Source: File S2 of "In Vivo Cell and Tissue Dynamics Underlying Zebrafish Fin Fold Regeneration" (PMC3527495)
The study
The authors amputate the tail fin fold of zebrafish larvae with a scalpel and use live confocal imaging of fluorescent transgenic animals to describe how its cells and tissues behave during regeneration. The fin fold is a thin appendage with layers of epidermis on either side of a middle layer containing mesenchymal cells.

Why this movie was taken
It is part of the description of the wound healing phase, using live cytoskeleton markers. An anaesthetised 2 days post-fertilization actb1:myl12.1-eGFP larva was amputated about 5 min before imaging, probably just distal to the notochord tip (the paper's regular cut). The transgene reports myosin (eGFP-tagged myosin light chain), shown in greyscale. Single panel, maximum projection of confocal z-stacks, 20x objective, one frame per minute. The printed clock runs from 5 to 180 min and matches time after amputation. Anterior is to the left, so the cut edge faces right. Scale bar 50 µm.

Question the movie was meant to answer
How are myosin and the shape of the tissue distributed at and near the cut edge, and do they change over the first three hours after amputation?

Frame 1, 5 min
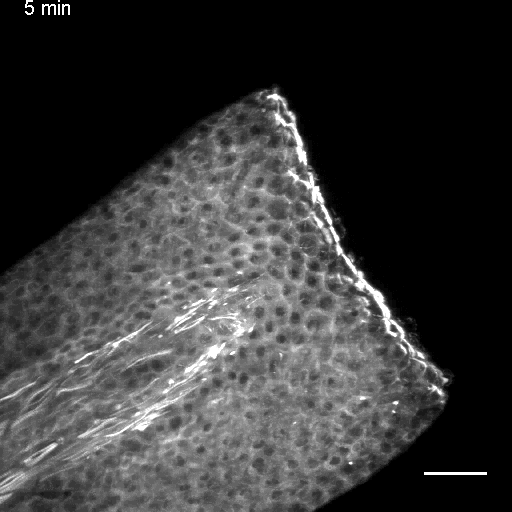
The larval fin fold is a flat paddle with an epidermal sheet on each face and mesenchymal cells between them. At this age each sheet is known to have an outer periderm and a basal layer, which together seal the body from the water. Non-muscle myosin II pulls on actin filaments to set cell shape and tension, and the tagged light chain shows where myosin gathers, though not how hard it pulls. Amputation opens the fold, so the question is whether myosin draws the wound closed and reshapes the stump.

By 5 min the wound margin has already concentrated myosin into a nearly continuous cable along the whole cut. This is too fast for new synthesis to be the likely source, so existing myosin was probably recruited to the edge. In places the cable is doubled, perhaps the margins of the two epidermal sheets or of separate layers, overlaid by projection. Such a cable could tighten like a purse string, which in other larval fin wounds is the response of the superficial layer while basal cells migrate (PMC7721437), but contraction is not yet shown. Behind it, epidermal cells keep weaker cortical and cytoplasmic myosin around dark nuclei, and most are still rounded or polygonal. The stump is broad, with distinct corners. The cut is slightly oblique, so one corner lies less far distal and a little nearer the axial fibres, and the edge is already gently concave, about 20 µm deep. The bright axial fibres farther in are probably muscle or other contractile cells around the notochord tip, present before the cut.

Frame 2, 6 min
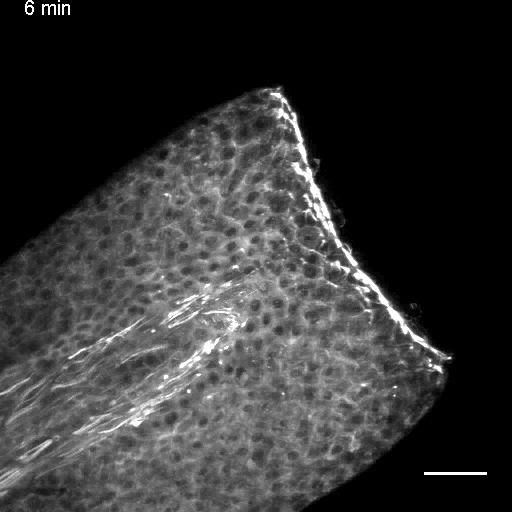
The wound margin has begun to tighten. In one minute the myosin cable has become smoother and more continuous, and the loops that doubled it toward the ventral or dorsal corner nearest the axial fibres have largely merged into one line. The two corners of the cut are about 5% closer, roughly 255 µm apart instead of 270 µm, and the edge between them bows further inward. The corner that moved most shifted more than the axial fibres did, so drift of the whole tail cannot easily explain this, though tilting could contribute.

This fits a purse string: myosin in neighbouring edge cells probably pulls on actin linked through their junctions, shortening the margin as a unit. About one cell behind it, a broken row of myosin patches is now clearer. It could be recruitment to cell borders there, or the margin of another epidermal layer seen through projection. Farther in, epidermal cells mostly keep their rounded or polygonal shapes, so the early response is concentrated at the edge.

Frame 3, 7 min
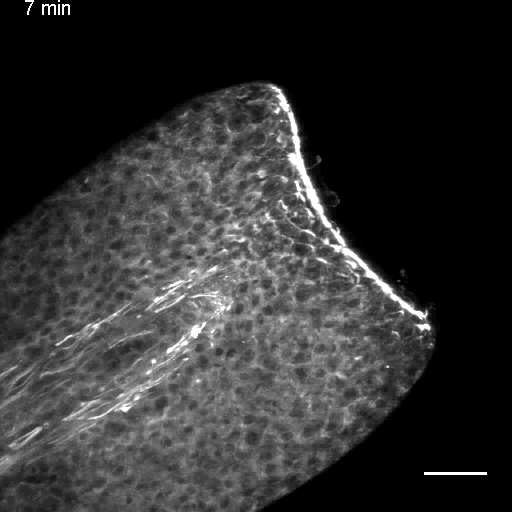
The wound margin is shortening quickly, and the contraction is now reshaping the whole end of the stump. The ends of the myosin cable, close to the two corners, are roughly 220 µm apart, more than a tenth closer than a minute ago. Measured against the axial fibres, both corners move toward the midline, so whole-tail drift cannot explain the narrowing, though some tilt may add to it. The dorsal and ventral flanks curve in behind them, rounding corners that were sharp.

The myosin cable has become smoother and more nearly single as the margin shortens, as expected if linked edge cells contract together. It is still interrupted at the corner nearer the axial fibres, where the edge may be folded.

Behind the middle of the cut, myosin now marks curved cell borders several cells deep, some joining the cable obliquely. These cells may be pulled by the shrinking margin and recruiting myosin under tension, but a shift in imaged layer could also expose such borders. Farther in, cells still look largely unstretched.

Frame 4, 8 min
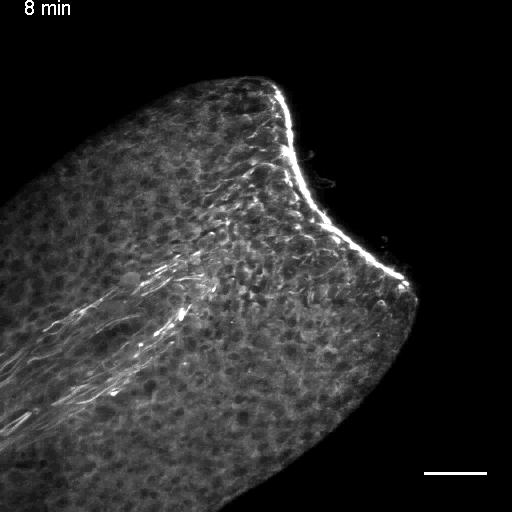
The wound margin keeps contracting, and the strain is now spreading into the epidermis behind it. The ends of the cable are about 190 µm apart, down from roughly 220 µm, and the rounded corners of the fin fold about 210 µm. Relative to the axial fibres, both ends still move toward the midline. Recognisable stretches of the myosin cable all shorten, by about 10-20%, so contraction is shared along the margin, as a purse string predicts. The middle of the cable stays as far from the fibres as before, so the wound is narrowing by its corners swinging in, not by its centre retracting.

Behind the cable on one side of the axis, cell borders have become long, arched myosin-rich lines running from the margin toward the notochord tip. Cells there look drawn out, and myosin also outlines distorted cells near the tip. Pulling by the margin probably stretches these cells and may recruit myosin, although tissue buckling or a changed imaged depth could contribute. Since 5 min the distant epidermis and the deep fibres have dimmed together by about a third, most likely an imaging change, so this does not show myosin draining from cells into the cable. Proximal cells remain mostly rounded.

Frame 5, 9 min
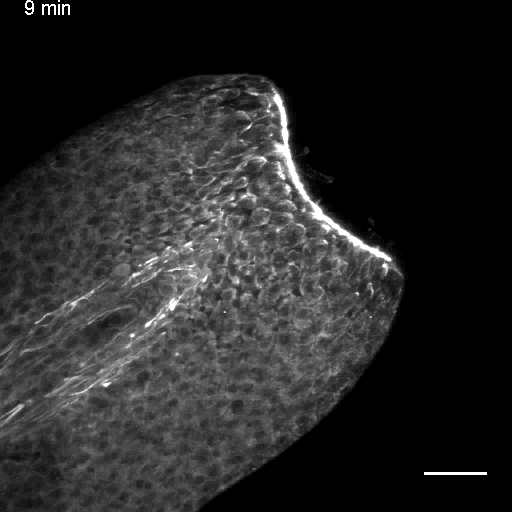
The wound margin is still closing like a purse string, at nearly the same pace. The ends of the cable are about 165 µm apart, down from 190 µm, both moving toward the midline once the drift shown by the axial fibres is removed. Its recognisable stretches each shorten by roughly 10-15%, so edge cells along the margin still appear to contract together. The middle of the cable has barely approached the fibres, so the stump is mainly narrowing.

The epidermis behind now looks crowded as well as stretched. Several rows of rounded cells, about 15 µm across, have become distinct behind the middle of the cable, many with a crescent of myosin along one border. As the margin shortens, these cells are probably squeezed along it and bulge out of the sheet. Recruitment of cortical myosin may sharpen their outlines, though bulging could also bring them into clearer view. Near both corners, more cells gain myosin outlines, and fine borders fan inward from the cable at one corner, as if converging on the shrinking edge.

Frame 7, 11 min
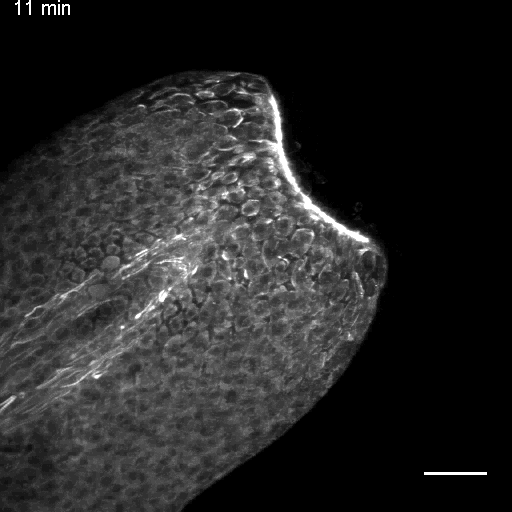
The purse string is still closing the wound, but more slowly, while rounding of epidermal cells spreads well behind it. The ends of the myosin cable come from about 160 to 140 µm apart in two minutes, roughly half the earlier rate. Both still move toward the midline after drift is removed, while the middle keeps its distance from the axial fibres. The bunched tissue probably resists further shortening more strongly, though falling myosin activity could also slow it.

Cells behind the margin now have more complete myosin outlines, and dark clefts separate many of them. Beside the notochord region small rounded cells become distinct on both sides of the axis, and drawn-out cells gain outlines along both flanks. The front of the clefts moves proximally from roughly 120 to 160 µm from the cut in these two minutes, about 20 µm per minute. Squeezing at the edge alone may not explain rounding that travels so far. In larvae wounded in hypotonic medium, basal cells swell by about half within 90 s and shrink back over 15 min (PMC7721437), so swelling from water entry is a candidate. Cortical contraction set off by a spreading signal, or buckling, could also contribute; myosin alone cannot separate these.

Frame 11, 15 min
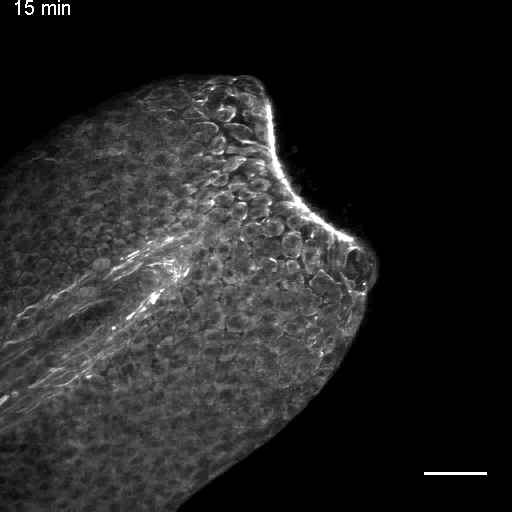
The purse string is nearing a stall. The ends of the myosin cable come from about 140 to 128 µm apart in four minutes, roughly 3 µm per minute against 10 just before, while its middle keeps its distance from the axial fibres. The cable stays continuous and strongly myosin-rich, so it probably still holds tension, now nearly balanced by the compressed tissue behind it.

That tissue is still rearranging. Behind the middle, rounded epidermal cells remain distinct, with dark clefts between them. Elongated cells run into the cable on one side, and fine parallel folds or narrowed cells meet it at right angles near the corner closest to the axial fibres, as expected where a shortened margin gathers the sheet.

Beside the notochord, the small rounded cells lose their sharp outlines and clefts within minutes, while fainter ones appear farther proximally. Distant rounding therefore looks transient and may travel as a wave, favouring a spreading signal or passing strain over lasting compression, although focus changes could contribute.

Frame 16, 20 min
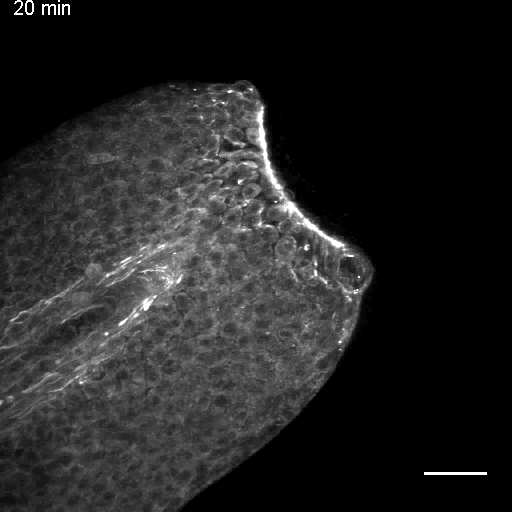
The purse string has now stalled, while the epidermis behind it is recovering its flat, close-packed form. The ends of the myosin cable stay about 128 µm apart for five minutes, and the cable moves with the axial fibres. It remains continuous and strongly myosin-rich, so it is probably holding the margin rather than still shortening it.

Behind it, the zone of separated, rounded cells shrinks toward the wound. At the corner farther from the axial fibres, large rounded cells and their clefts give way to a finer, closely packed sheet. On the other flank, outlines fade into even tissue, leaving rounded cells mainly in a band near the cable. The cells are probably relaxing their cortices or losing water and closing the gaps, although a superficial sheet spreading over them could look similar.

This recovery occurs without the margin lengthening, so continued shortening is not needed for it, and compression alone is a weaker explanation for the rounding. Beside the nearer corner, parallel folds and a dark, myosin-bounded pocket persist, perhaps trapped fluid or folded tissue.

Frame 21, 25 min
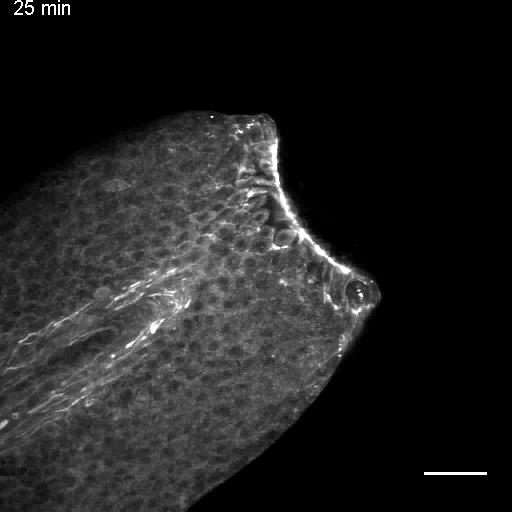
The epidermis keeps recovering its flat form while the wound margin holds, perhaps still creeping shorter. The ends of the myosin cable go from about 130 to 121-125 µm apart, but part of that comes as the tail shifts in the last minute. In that minute the nearer-corner flank also folds about 15 µm toward the midline and the other flank a few micrometres, after holding still since 15 min, so the fold is probably briefly curled or tilted. The middle stays about as far from the axial fibres. The cable remains myosin-rich but becomes less even, with a short spur pointing inward near its middle.

Rounded cells on the nearer-corner side of the axis lose their outlines and merge into even epidermis, leaving mainly a small group directly behind the cable. This fits cells relaxing and regaining contact from proximal to distal, although a superficial sheet covering them remains possible. Toward the farther corner, a dark cleft closes, but elongated cells stay packed at right angles to the margin, as expected if it still gathers them. A dark gap persists just behind the cable. It keeps over half the signal of the surrounding epidermis, so some tissue still spans it; one layer has probably withdrawn there, rather than the whole skin standing open.

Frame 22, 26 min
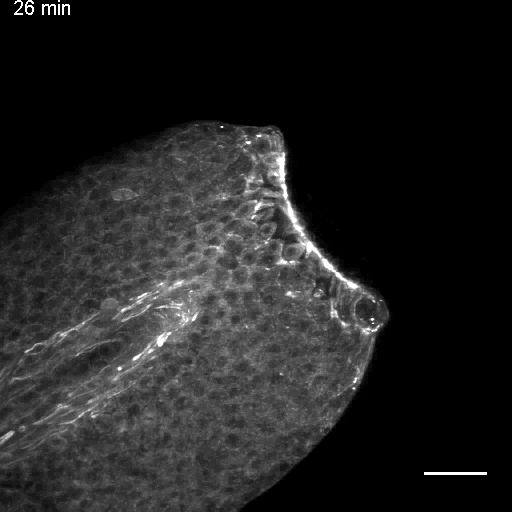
The near-corner flank of the fin fold swings back out to where it lay before, while the purse string holds. Relative to the axial fibres, this flank moves out about 15 µm in one minute, which exactly undoes its inward fold of the minute before; the other flank also returns by about 3 µm. The ends of the myosin cable stay about 122 µm apart. A one-minute excursion that reverses completely, while the whole tail is also shifting by about 10 µm, fits the thin fold briefly curling or tilting. It is not active spreading of the epidermis, nor lasting relief of the buckling imposed by the shortened margin.

The tissue behind the cable is little changed by it. The dark gap stays about the same size, and rounded cells beside it have clearer outlines, so either contacts are briefly strained or a different depth is exposed. The corner pocket is now rounder and no smaller, with its myosin spots against the outer rim, which weakens my earlier reading that it was losing fluid or contracting.

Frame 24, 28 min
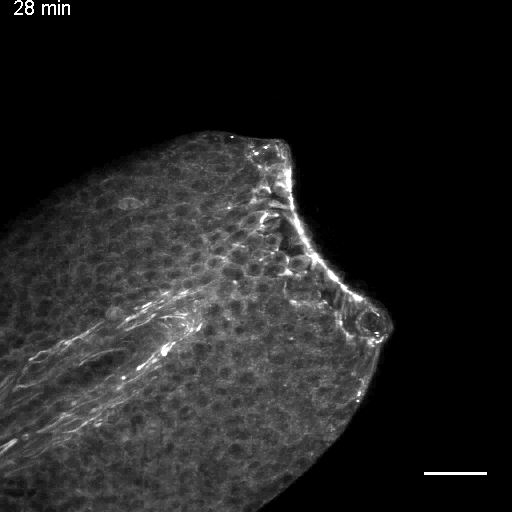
The wound margin is holding its length while the epidermis just behind it keeps rearranging. The cable's ends remain about 120 µm apart, and the cable, both corners and the flanks move together with the axial fibres. The near-corner flank stays where it returned to, which confirms a brief tilt or curl rather than steady spreading.

Beside the axis, myosin now outlines a patch about 25 µm wide with a bracket-shaped border, where there were only spots. This could be the edge of a cell sheet being drawn toward the gap, or a large cell's contracting border. A small rounded, myosin-rich body next to it fades over the same two minutes, perhaps covered, shed or out of focus. Several rounded cells behind the cable lose sharp outlines, but the main dark gap persists, so the layer that withdrew there has not yet rejoined the margin.

At the farther corner, myosin spots now rim a darker area resembling the near-corner pocket, probably tissue folded where the shortened margin ends.

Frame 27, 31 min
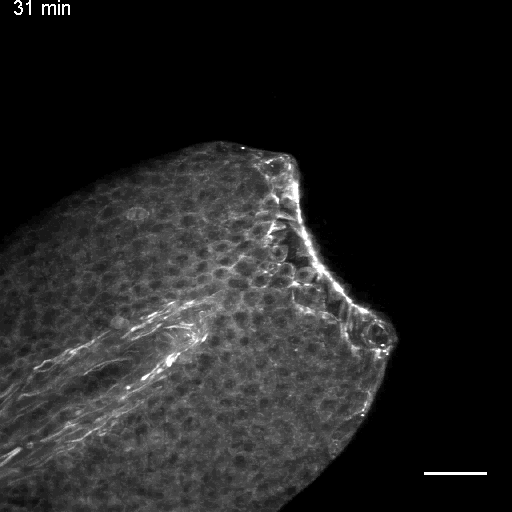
The wound has settled into a mechanically steady state, with the purse string holding while only small rearrangements continue behind it. The ends of the myosin cable stay about 120 µm apart, and the corners and axial fibres shift together to within a few micrometres, so the margin is neither clearly shortening nor relaxing. Persistent myosin enrichment suggests it still bears tension.

The bracket-shaped border beside the axis persists but does not clearly advance toward the cable, which weakens the idea that a sheet is being quickly drawn over the gap. It now lines up more clearly with the folds at the near corner, so it may be the edge of a recessed epidermal layer rather than one cell's border.

The dark gap remains open, and one cell beside it becomes rounder and more sharply outlined. Local contact remodelling or a slight change of depth could explain that. At the farther corner, the myosin-rimmed pocket becomes more compact, perhaps as the fold tightens.

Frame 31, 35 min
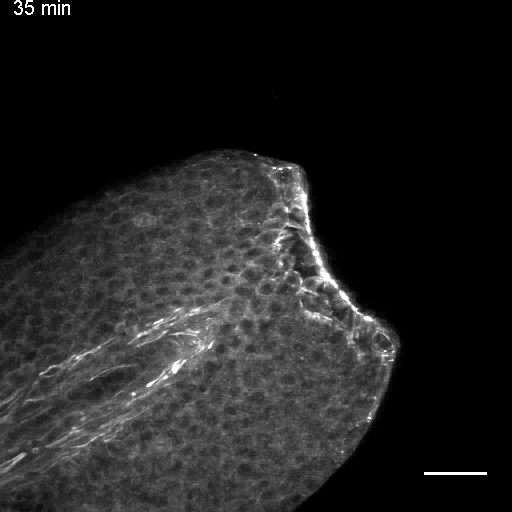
The wound margin is mostly holding, with at most a slow further contraction, while the layer behind it begins to close up. The fin-fold corners come only a few micrometres closer, from about 169 to 162 µm, each shifting slightly toward the midline relative to the axial fibres. Because slight tilt could account for that, the strongly myosin-rich cable is still best read as bearing tension without much shortening.

Beside the dark gap, the cell that had rounded up keeps its sharp outline for about two minutes, then becomes narrower and blurred, and small rounded bodies next to it fade. A neighbour against the cable turns from round to broader and flatter, with myosin along its outer side. These cells are probably relaxing their cortices and regaining contact, though a depth change could blur some outlines. The gap shrinks by about a fifth, and the bracket-shaped border moves some 4 µm toward the cable, which itself stays put relative to the fibres. That is the first sign that this border is a sheet edge being drawn back to the margin. The near-corner pocket becomes smaller, perhaps by contracting or losing fluid, though folding or tilt could look similar.

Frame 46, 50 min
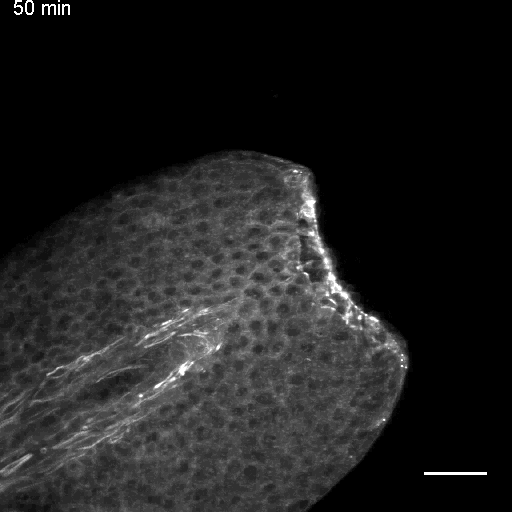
The epidermis is now closing in on the purse string, so the dark strip behind the cable narrows from its proximal side while the wound margin holds its length. The bracket-shaped border moves a further 10-15 µm toward the cable relative to the axial fibres, shortening and breaking up as it goes, while the cable itself shifts by only about 2 µm. This supports a retracted cell sheet being drawn or crawling back to the margin.

Beside the dark gap, the last rounded cells flatten into the sheet, and the gap's ragged proximal edge becomes straight by about 45 min. The gap shrinks throughout, to about a quarter of its area at 35 min, leaving a narrow slit. At the near corner, the pocket disappears, and the strip there condenses into myosin-rich clumps against the cable, probably where contracting cell borders or folds are packed together.

The corners stay about 160-165 µm apart, yet the cable becomes beaded and uneven, especially toward the near corner. Edge cells may be starting to dismantle it, although folds overlapping it could look similar.

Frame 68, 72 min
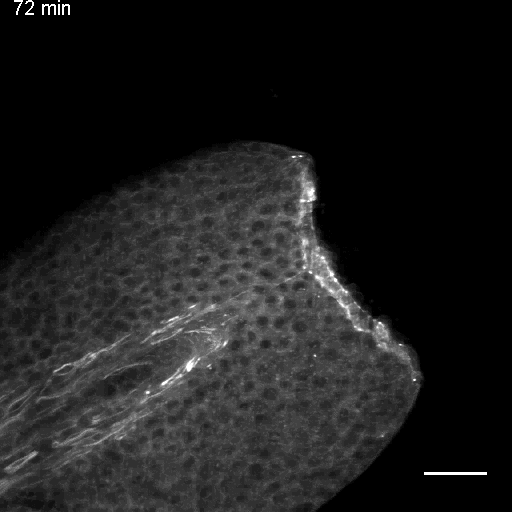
The purse string is now letting the wound margin lengthen as the epidermis finishes closing the dark strip behind it. The fin-fold corners separate gradually from about 170 to 200 µm, each moving away from the midline relative to the axial fibres. Whole-tail drift cannot explain this; falling tension in the edge cells probably lets the squeezed stump spread, though uneven flattening could add to it.

Behind the cable, the slit keeps narrowing, is only a small dark spot at 60 min and is gone by about 65 min. The bracket-shaped border and the slit's proximal rim become a nearly continuous myosin line, separated from the outer cable by a band about one cell wide, with myosin on cross-borders. The brightest single line thus gives way to a two-edged band, supporting remodelling of the cable, but not its loss. The inner line may be the edge of a sheet that has met the margin cells. Farther in, evenly packed cells with softer outlines suggest cortical relaxation, though some dimming could be bleaching.

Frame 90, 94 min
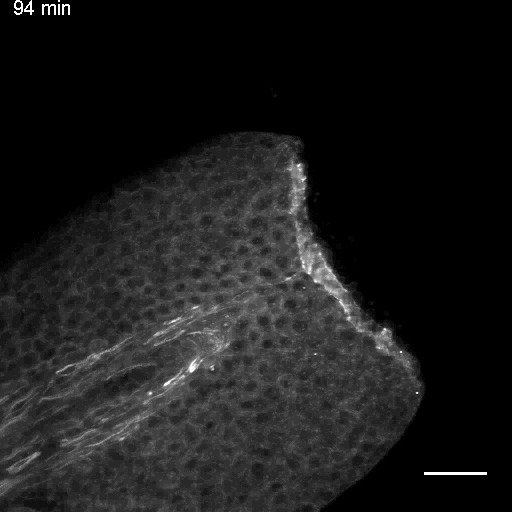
The wound margin continues to relax outward, and the stump end is regaining width at about 1 µm per minute. The fin-fold corners go gradually from about 200 to 220 µm apart, while the axial fibres barely move; one flank spreads more than the other. The band itself lengthens too: the stretch from the meeting point of the thin axial line to a recognisable myosin lump grows from about 71 to 80 µm. Edge cells are probably yielding as their tension falls or the compressed tissue pushes back, although uneven flattening may contribute.

Myosin remains enriched but is redistributing. The double-edged band with cross-borders becomes more filled and less sharply partitioned, perhaps as myosin leaves cell borders or the edge cells thicken or overlap. On the wider-spreading side, its inner line turns from patchy to smooth and stays in place, supporting a stable junction between sheet and margin. Bright spots at that corner disappear, leaving myosin-poor epidermis there. The closed strip has not reopened, so the rejoined layer withstands this relaxation. The general dimming is shared by the deep fibres and is probably bleaching.

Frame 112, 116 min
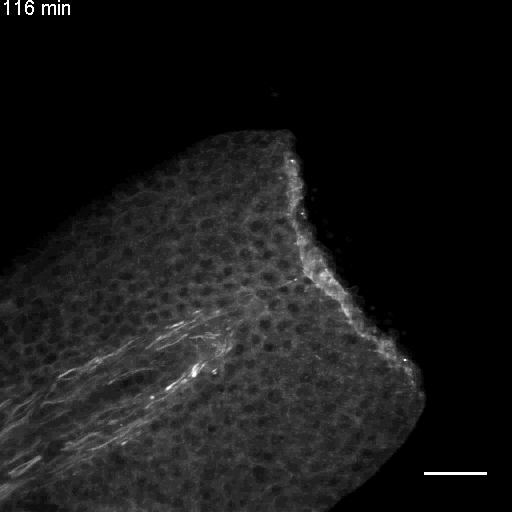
The wound margin is still relaxing outward, but at about half the earlier rate. The fin-fold corners separate from roughly 220 to 230 µm over 22 minutes, and most of this comes from one corner moving away from the axial fibres, while the other barely shifts. The stump is probably approaching a new balance as edge tension falls and the compression stored behind it is spent, although slight tilt could account for part of so small a change. The end is about 20 µm concave, no more than at 5 min, so this curve is not by itself a trace of the early contraction; the remaining difference is in width.

Edge cells keep myosin enriched. The whole image dims, but the band's inner line stays about 2.2 times as bright as the epidermis, so most of its apparent weakening is bleaching. Cross-borders blur and the interior becomes more even, and the protruding lump near one corner flattens into the margin. This fits edge cells spreading or overlapping while the line where they meet the sheet behind persists. The epidermis behind them stays evenly packed and unbroken even though the margin is now far from its tightest.

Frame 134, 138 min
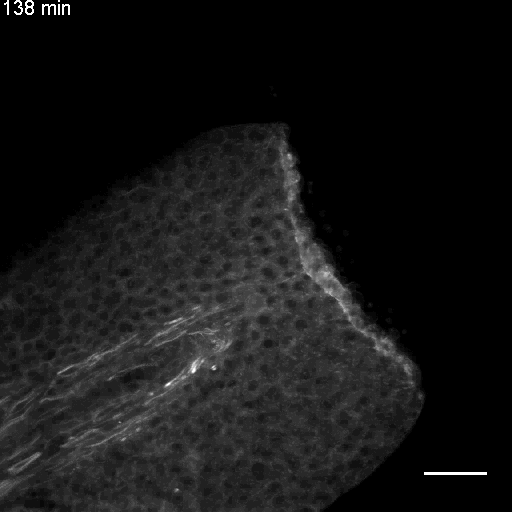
The stump keeps spreading slowly while the two-part organisation of myosin at the margin holds steady. The fin-fold corners move from about 230 to 240 µm apart in 22 minutes, each shifting only a few micrometres away from the midline relative to the axial fibres. That fits edge cells still yielding under low residual tension, though slight tilt could account for part of it. The stump is still about 30 µm narrower than at the start, but its concavity is unchanged and matches that of the fresh cut.

Within the edge band, the inner border remains a smooth, nearly continuous line, reaching closer to the corner farther from the axial fibres. Line and band fade in step with the epidermis behind, so the fading is mostly bleaching and myosin is not visibly moving from one to the other. The inner line is probably a stable junction keeping cortical myosin between the sheet and the margin cells outside it. Those cells form a scalloped outer edge, rounded rather than stretched, as expected if little tension runs along it. The epidermis behind remains closely packed.

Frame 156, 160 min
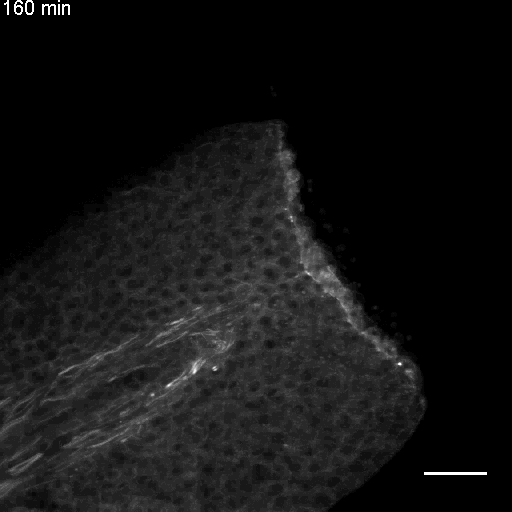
The stump is still relaxing outward very slowly, while myosin along the margin keeps its pattern and gains local bright points. The fin-fold corners go from about 240 to 250 µm apart in 22 minutes, the axial fibres barely moving, so edge cells probably still yield under low residual tension. Slight tilt could explain part of so small a change.

The inner border of the edge band dims with the rest of the tissue but stays about twice as bright as the epidermis and nearly as continuous as before, so it still looks like a stable junction and is not clearly being dismantled. Against it, myosin gathers in points: the spot where the thin axial line joins it brightens by about a third relative to the epidermis, and another appears near one corner by 142 min and persists. Several cell borders or folds probably meet at these places, where myosin can collect. The outer edge declines slightly in relative signal, and the margin cells there remain a lumpy, broadly myosin-enriched rim. The epidermis behind stays closed.

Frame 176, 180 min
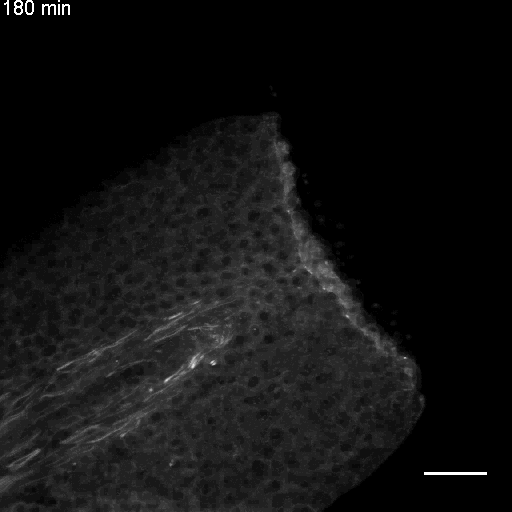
The stump has almost stopped relaxing, and the margin keeps a broad, organised myosin rim. The fin-fold corners gain only a few micrometres in 20 minutes, to about 255 µm apart, after allowing for the small drift shared with the axial fibres. That is within what slight tilt could produce, so edge tension and tissue resistance are probably close to balance. The corners have regained about 95% of their 5 min separation, and the end is about as concave as it was then, so the early change of shape is almost fully reversed. The strongly myosin-rich stretch is still shorter than the original cut.

The bright spots at the junction with the axial line and near the corner closest to the axial fibres fade beyond the general dimming, so these were probably temporary gatherings. The thin axial line and the inner border dim only as much as the epidermis, and so persist. Margin cells remain a lumpy, myosin-enriched rim, perhaps thickened or overlapping, beside closed, evenly packed epidermis. Over three hours myosin went from a thin contracting cable to this wider rim, which keeps most of its enrichment once bleaching is considered.

